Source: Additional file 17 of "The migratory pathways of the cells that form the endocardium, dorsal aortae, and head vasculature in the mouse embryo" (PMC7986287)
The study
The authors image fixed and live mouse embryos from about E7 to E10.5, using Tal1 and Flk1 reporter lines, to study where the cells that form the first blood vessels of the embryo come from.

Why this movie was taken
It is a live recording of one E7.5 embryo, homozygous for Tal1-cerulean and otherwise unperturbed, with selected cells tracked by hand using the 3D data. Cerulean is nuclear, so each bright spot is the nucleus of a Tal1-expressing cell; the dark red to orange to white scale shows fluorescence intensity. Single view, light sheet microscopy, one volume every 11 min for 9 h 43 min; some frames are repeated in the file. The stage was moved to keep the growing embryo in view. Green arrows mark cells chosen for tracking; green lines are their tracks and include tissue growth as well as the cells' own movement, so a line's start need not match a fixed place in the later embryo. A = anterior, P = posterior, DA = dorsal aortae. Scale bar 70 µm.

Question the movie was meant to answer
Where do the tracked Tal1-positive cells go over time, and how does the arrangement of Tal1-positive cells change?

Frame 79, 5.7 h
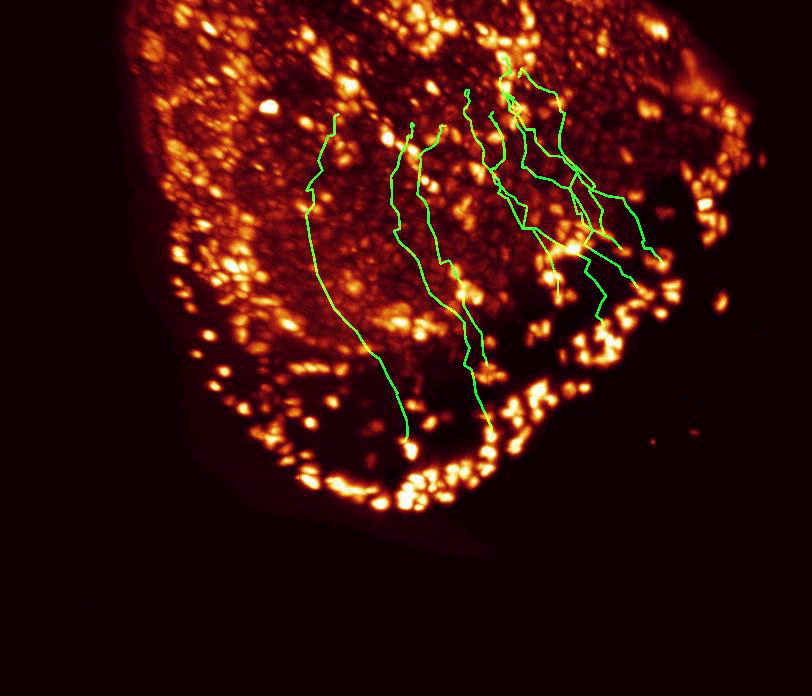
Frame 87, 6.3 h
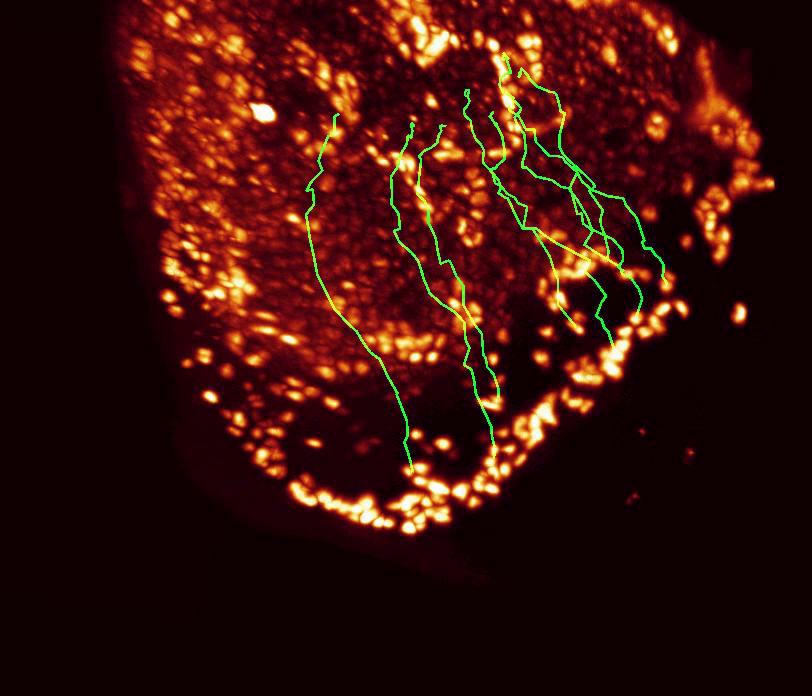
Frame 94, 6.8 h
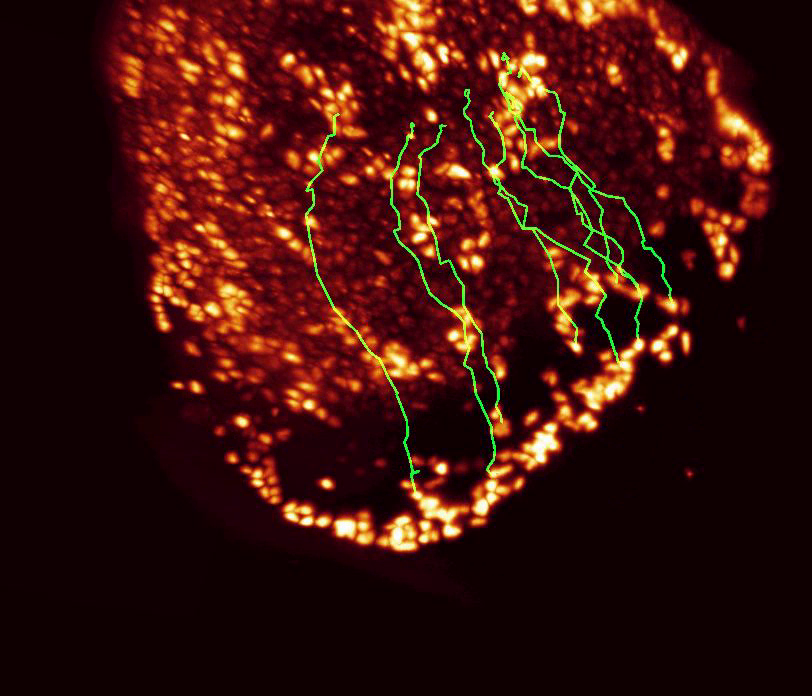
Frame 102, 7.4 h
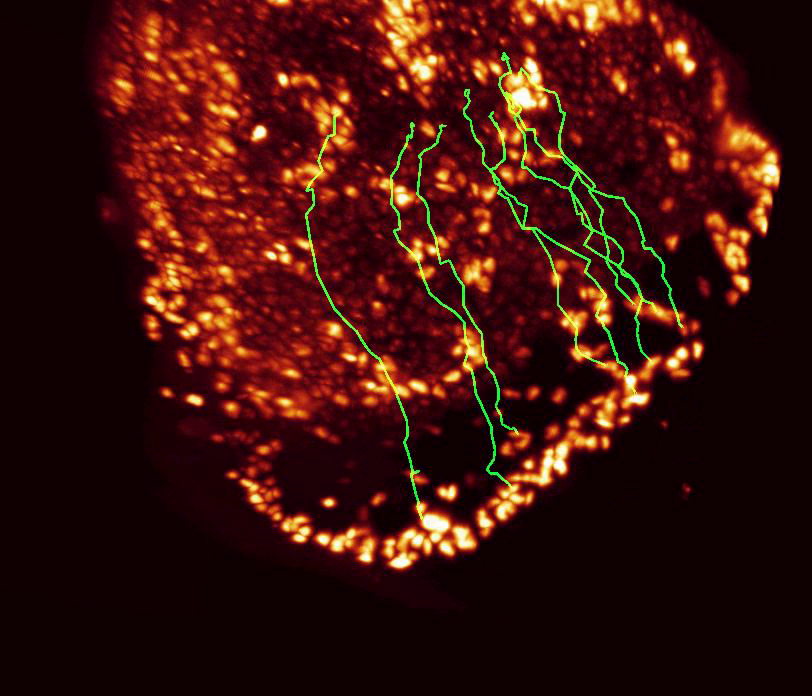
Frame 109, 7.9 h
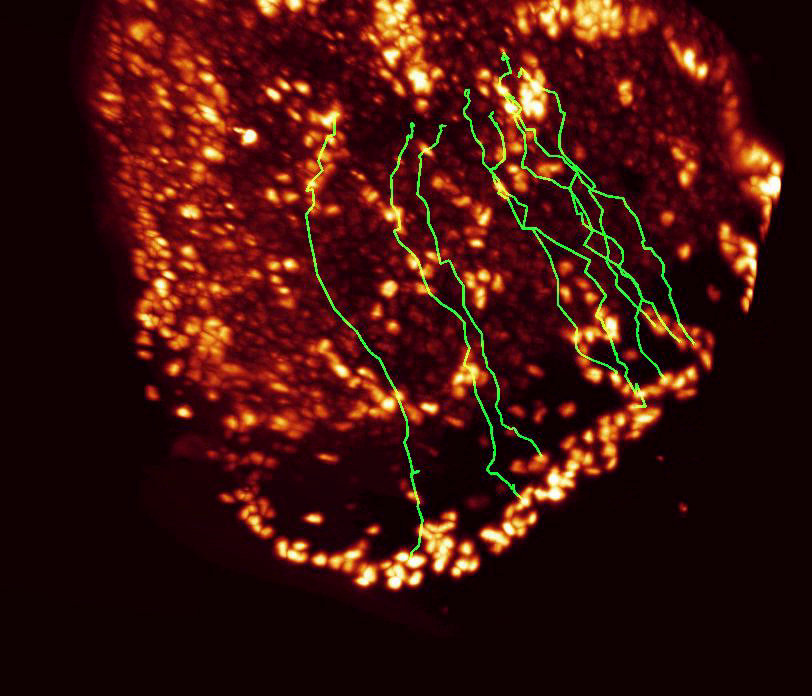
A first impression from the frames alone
Bright Tal1 nuclei string into proximodistal strands along the routes that tracked cells took earlier. Seen: from about 6.8 h, and clearly at 8.8-9.7 h, bright nuclei form loose chains that run from the proximal column to the arc at the dense edge. Several lie close to the older parts of the tracks, with darker tissue of dim nuclei on either side. Inference: later progenitors may reuse a permissive path, or the chains may be yolk-sac vessel strands stretched along the growth axis and prefiguring a link between yolk sac and aorta. Caution: the tracks are drawn in image coordinates while tissue flows distally, so the match may only show that strands and cell displacement share the direction of growth.

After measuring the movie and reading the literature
Yolk-sac cords form, not along migration paths
In one mouse embryo filmed as its first vessels form, bright blood-vessel precursors in the yolk sac gather into loose cords, but their apparent match to paths taken earlier by migrating cells comes from drawing those paths in fixed positions while the tissue slides about 160 micrometres beneath them.

What could not be tested comes first: cell depth, endothelial identity and a second embryo. All counts are from one projected embryo.

The dense proximal domain is the yolk sac, and the arc beyond the gap is the forming dorsal aorta. In it, bright Tal1 nuclei gather into loose cords. The green lines do not create them: Additional file 18, the same recording with two other tracks, shows them too, and file 16 shows cords on the opposite face, some as arcs and loops. Nuclei are more clumped than random placement by 2.5-4.5 SD from about 6 h, without a steady rise, and hardly so before; their preference for the proximodistal axis is at most about 1.5 SD. Loose cords and clumps is a fairer description than proximodistal strands.

The match to earlier routes fails. In image coordinates 46 of 104 bright nuclei lie within 10 px of a track in the last frame, but sideways-shifted tracks catch 33.6±12.2 and 21% of shifts do as well. At two earlier time points the overlap equals or slightly exceeds every shifted copy, so the visual impression is understandable. The decisive test removes tissue motion. Nuclear texture shows the yolk sac moving roughly 160-175 µm after 3.9 h, while the drawn lines stay put. Carried with the tissue, tracks leave the middle yolk sac for the aorta and posterior edge. Only 8 of 104 nuclei, or 12 of 104 using motion from dim nuclei alone, then lie near older track points, no more than shifted copies catch. Accumulated motion estimates lose precision over many steps, but both versions agree.

Where cord cells come from is less certain. Traced back to 5.7 h, 75 of 103 sites have a bright nucleus within 12 px, against 35% of random tissue points. Linked nuclei show no mean motion relative to tissue, whereas the anteriormost tracked migrating cell does, at 1.65 px per step. Of 36 long-linked nuclei, 7 brighten clearly. Linking loses most nuclei and favours slow ones, so some recruitment or brightening is not excluded. Stretch varies in direction and may contribute.

The paper already states that these cells 'are also clustering into cords', and its Fig. 3 legend warns that line origins lose their meaning as the embryo grows. Reviews describe the same stage as early capillary plexus formation. What is left is a negative test of an overlay impression. A yolk-sac to aorta link is not shown here, though the paper describes vitelline arteries posteriorly.

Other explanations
1. Later progenitors reuse a path (about 3%). For: visual overlap, and overlap at or just above all shifted copies at points 36 and 42 in image coordinates. Against: no excess in the tissue frame with either flow. Not excluded: a path fixed in a layer moving differently from the visible nuclei; depth untested.
2. Tissue stretch draws cells into strands (about 15% as main cause, likely contributor). For: stretch from point 31 is 1.3-1.8 on one axis and 0.9-1.3 on the other. Against: main axis is near vertical only at some upper and middle sites and 77-85° off vertical at lower sites.
3. Tal1 brightening in place, or fading of the surround (about 15% as main cause). For: 7 of 36 nuclei linked for 12 or more steps brighten over 1.3-fold; the surround darkens by eye. Against: their median brightness goes only from 0.73 to 0.78, though display saturation limits this.
4. Posterior column is a forming vitelline artery (about 30%, that column only). For: the paper reports vitelline arteries posteriorly. Against: no continuous link across the gap seen here.
5. Cords are an illusion of the green lines, or chance grouping (under 5%). Against: visible in file 18, and pair excess of 2.5-4.5 SD from point 33; for: little excess at points 24-27.
Causes 2-4 are not mutually exclusive.

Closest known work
PMC7986287 (opened, source): nearest; same recording, reports clustering into cords and explains in its legend why lines do not map onto later tissue. Left as new: only the numbers for tissue displacement and the negative overlap test.
PMC4138559 (opened at passages): review; angioblasts migrate distally into the yolk sac and form the primitive capillary plexus by about E8.5. Same process, no path reuse or tissue-frame tracking in the passages read.
PMC11137303 (opened at passages): review; plexus from distally migrating endothelial cells, fully established around E8.5, citing the source paper. Same process, same difference.
PMC3176223 (not opened, abstract opening only): model of angioblasts coalescing into networks; related mechanism.

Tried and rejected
Whole-image phase correlation of file 17 to file 18 failed; feature matching showed the two renderings differ by about 7° in plane. I measured on file 17 with green lines filled in and used file 18 by eye only. Depth from the two views was not attempted. Shift tests per track gave no consistent peak at zero, with exceptions: at point 37 track 1 scored 13 against 2-10 and the posterior group 32 against 18-28. The forward-backward check in a check (0 px) only inverts the same flow numerically and is not evidence of accuracy. My earlier wording that clumping increases over time was too strong: the excess is present by point 33 and fluctuates.

